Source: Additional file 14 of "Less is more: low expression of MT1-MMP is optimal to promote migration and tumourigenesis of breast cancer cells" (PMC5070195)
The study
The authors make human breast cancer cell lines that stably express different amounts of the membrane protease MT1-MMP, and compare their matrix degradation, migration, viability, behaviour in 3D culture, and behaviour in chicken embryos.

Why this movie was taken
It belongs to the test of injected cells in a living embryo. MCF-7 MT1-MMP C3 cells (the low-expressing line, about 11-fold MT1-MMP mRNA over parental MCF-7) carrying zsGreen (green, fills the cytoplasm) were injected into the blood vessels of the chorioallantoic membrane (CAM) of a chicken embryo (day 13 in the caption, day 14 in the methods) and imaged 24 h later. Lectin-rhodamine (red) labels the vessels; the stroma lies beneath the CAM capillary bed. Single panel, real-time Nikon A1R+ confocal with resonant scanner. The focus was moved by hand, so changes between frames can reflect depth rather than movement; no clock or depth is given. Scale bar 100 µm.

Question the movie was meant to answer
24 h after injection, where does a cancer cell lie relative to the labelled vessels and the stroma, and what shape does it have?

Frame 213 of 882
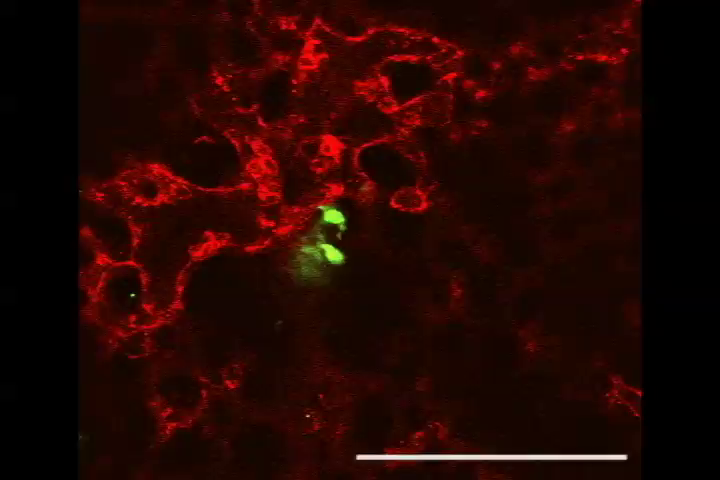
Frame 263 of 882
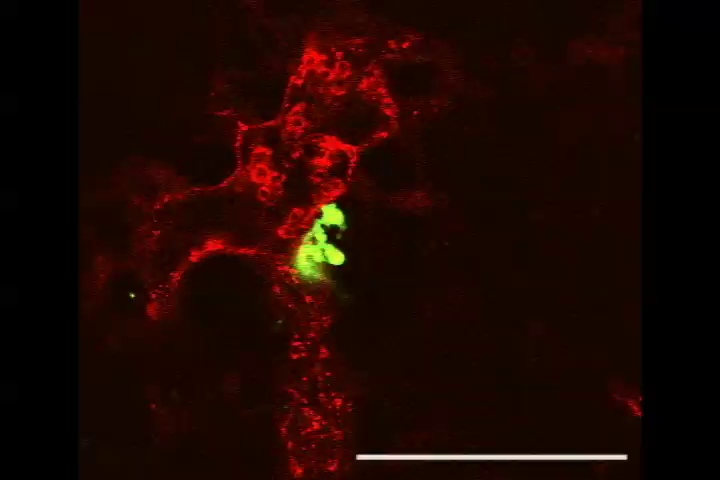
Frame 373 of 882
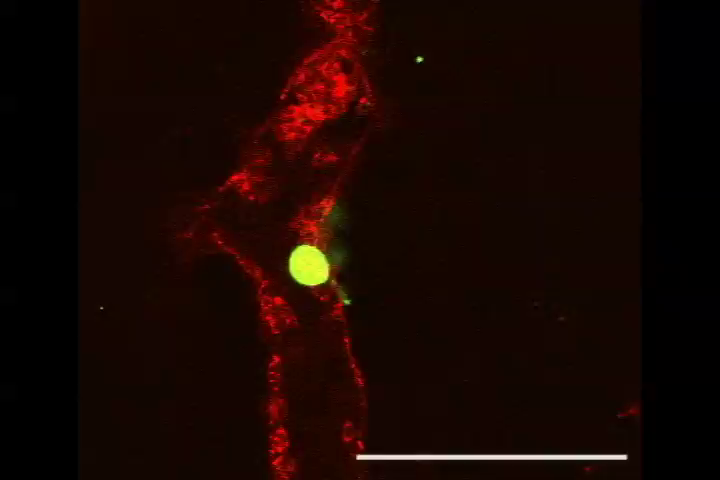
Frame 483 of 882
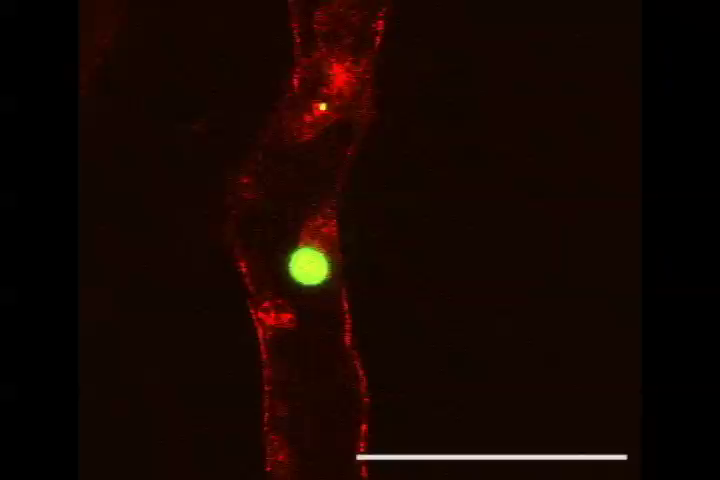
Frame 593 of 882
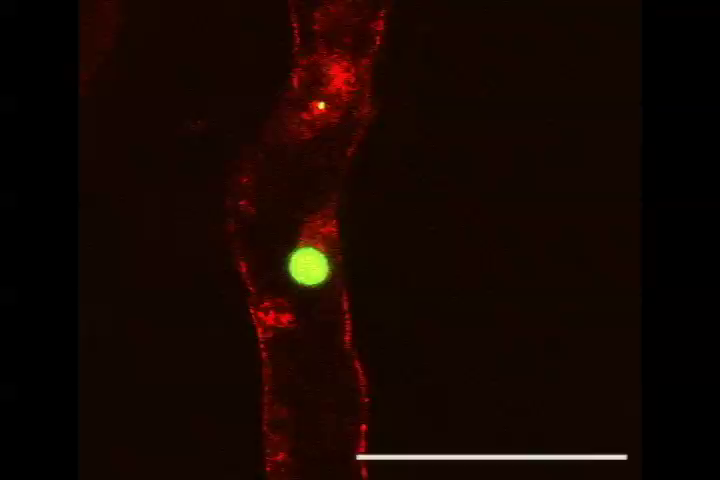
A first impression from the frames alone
One low-MT1-MMP cell appears to straddle a vessel wall, round inside and lobed outside. Seen: a smooth body about 15 µm across lies between two lectin-lined walls. In shallower planes it joins two irregular lobes on the other side of one wall. The same arrangement returns at the same sites on both focus passes. Inference: this is a cell caught partway through extravasation at 24 h, with two regions of different shape either side of the endothelium. It is the most direct answer to the movie's question. Two touching cells, or lobes in a poorly labelled capillary mouth, are not excluded.

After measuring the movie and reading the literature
"Escaped" cancer cell's body appears inside a vessel
In one filmed cancer cell that the authors describe as having left the circulation, the smooth round body appears to lie inside a small blood vessel while irregular lobes and a thin tail lie beside the vessel wall, so this one cell may be caught part-way out.

What could not be tested comes first. The movie has no membrane, nuclear or junction label, no depth scale and no other cell. Everything below concerns one cell in one movie.

The paper's caption says this low-MT1-MMP MCF-7 cell has extravasated and shows a protrusion into the stroma. The pixels fit the protrusion but qualify "has extravasated".

In the deepest planes the green body is a smooth sphere 14.7 µm across, between the lectin-lined walls of a vessel below the capillary plexus. From 45 to 225 degrees round its edge no labelled layer is found, while the same measurement detects a lectin-positive mass on its north side. The body is therefore best placed in the lumen. Against this, the east wall is distinct only above and below the sphere's closest approach, not at y=266-274 in 3 of 3 windows, and the lower half was never imaged.

In shallower planes two lobes lie on the vessel's shoulder. A bleed-corrected lectin ridge separates lobe 1 from the lumen. Lobe 2 has no such ridge, which fits an opening or mere geometry. The free sides of both lobes have background red. A thin tail lies about 4-7 µm outside the nearest red peak in 3 of 4 rows, but slightly deeper the wall comes close to it.

The neck to lobe 1 stays bright in 29 of 31 and 21 of 21 frames of the two passes, beside a hole that stays dark, so lateral blur alone does not make it. A partial valley at lobe 2, saturation and axial blur leave touching cells or fragments possible.

The strongest rival is a cell wedged where capillaries enter the vessel. The lobe outlines lie under brighter capillary label than all 924 local shifts. That excess falls to chance as the lobes come into focus, so no labelled capillary is found at their own depth, but a plugged capillary might not label.

The observation is confirmed. The reading, a cell part-way out, is the best explanation at about 55%, not shown. Direction, mechanism and any role of MT1-MMP are untested.

Intravascular breast cancer cells that breach chick endothelium with protrusions are already described (PMC6756237). What is left is one example whose body appears intravascular although its caption says extravasated. Figures 12 and 14 do not show this state. Whether such cells entered the plotted 15% is unknown. An unsaturated, calibrated stack with membrane, nuclear and junction labels would decide.

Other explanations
1. Wholly intravascular cell wedged at a capillary-to-vessel junction, lobes moulded into poorly labelled capillary stubs: about 25%. For: lobe outlines exceed all 924 local shifts for red in the overlying plexus; dark pillar-like hole between lobes. Against: the excess is at chance when the lobes come into focus and the free sides have no lectin. A plugged capillary might not label, so not excluded. The footprint test was devised after seeing the images.
2. Touching cells, or a cell plus fragments: about 13%. For: valley at lobe 2, different textures; C1 cells in Fig. 12b show a round cell and a separate lobed green cluster, and the paper reports fragment release for C1. Against: nearly saturated neck to lobe 1 beside a dark hole. Axial blur and saturation keep it open.
3. Cell outside indenting the vessel, or re-entering it: about 5%. Against: no labelled layer from 45 to 225 degrees. For: lectin-positive mass on the north side.
4. Focus, drift or display artefact: about 2%. Against: return frames match forward frames at about the adjacent-frame difference.

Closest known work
Nearest opened: PMC6756237 (passages). Same CAM model and overlapping authors; breast cancer cells arrested in vessels form invadopodia-based protrusions that breach the endothelium and mediate extravasation. Same: body in vessel, protrusion through wall. Left as new: one MCF-7 C3 example with a rounded body in a vessel below the plexus at 24 h, with lobes plus a tail, and its mismatch with the caption. Its figures were not viewed, so a matching image is not excluded. It cites Leong 2014 as the earlier demonstration; I did not find that paper and have not read it, nor Kim 2016 (the scoring protocol).
PMC5413977 (passages): LPP/Tks5 in extravasating cells in the CAM; differs: 4 h, NMuMG-ErbB2 cells.
PMC10297960 (passages): osteosarcoma cells in the process of extravasation in the CAM; scored as extravasated when outside labelled vessels and on a different plane.
PMC4277486 (passages): zebrafish, invasion-type and endothelial-covering extravasation of HeLa emboli.
PMC3577697 (passages): microfluidic extravasation; no matching shape in passages read.
PMC6303259 (passages): CAM vessel layout only.

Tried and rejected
Raw red inside the cell as wall: rejected, bleed from saturated green (slope 0.54 at the lobe flank; 0.40 at the sphere's south edge). Continuous east wall beside the sphere: rejected as too strong, no ridge at y=266-274 in 3 of 3 windows. "Both lobes behind a lectin wall": narrowed to lobe 1. Widest-path connection as proof of one cell: too weak with saturation and axial blur. Second focus pass as replicate: same object. Footprint test: favours the wedged rival at plexus planes and returns to chance at frames 131-151; post hoc. Temporal red variation as a flow test: not interpretable. 3D-culture movies: no vessels, no test.

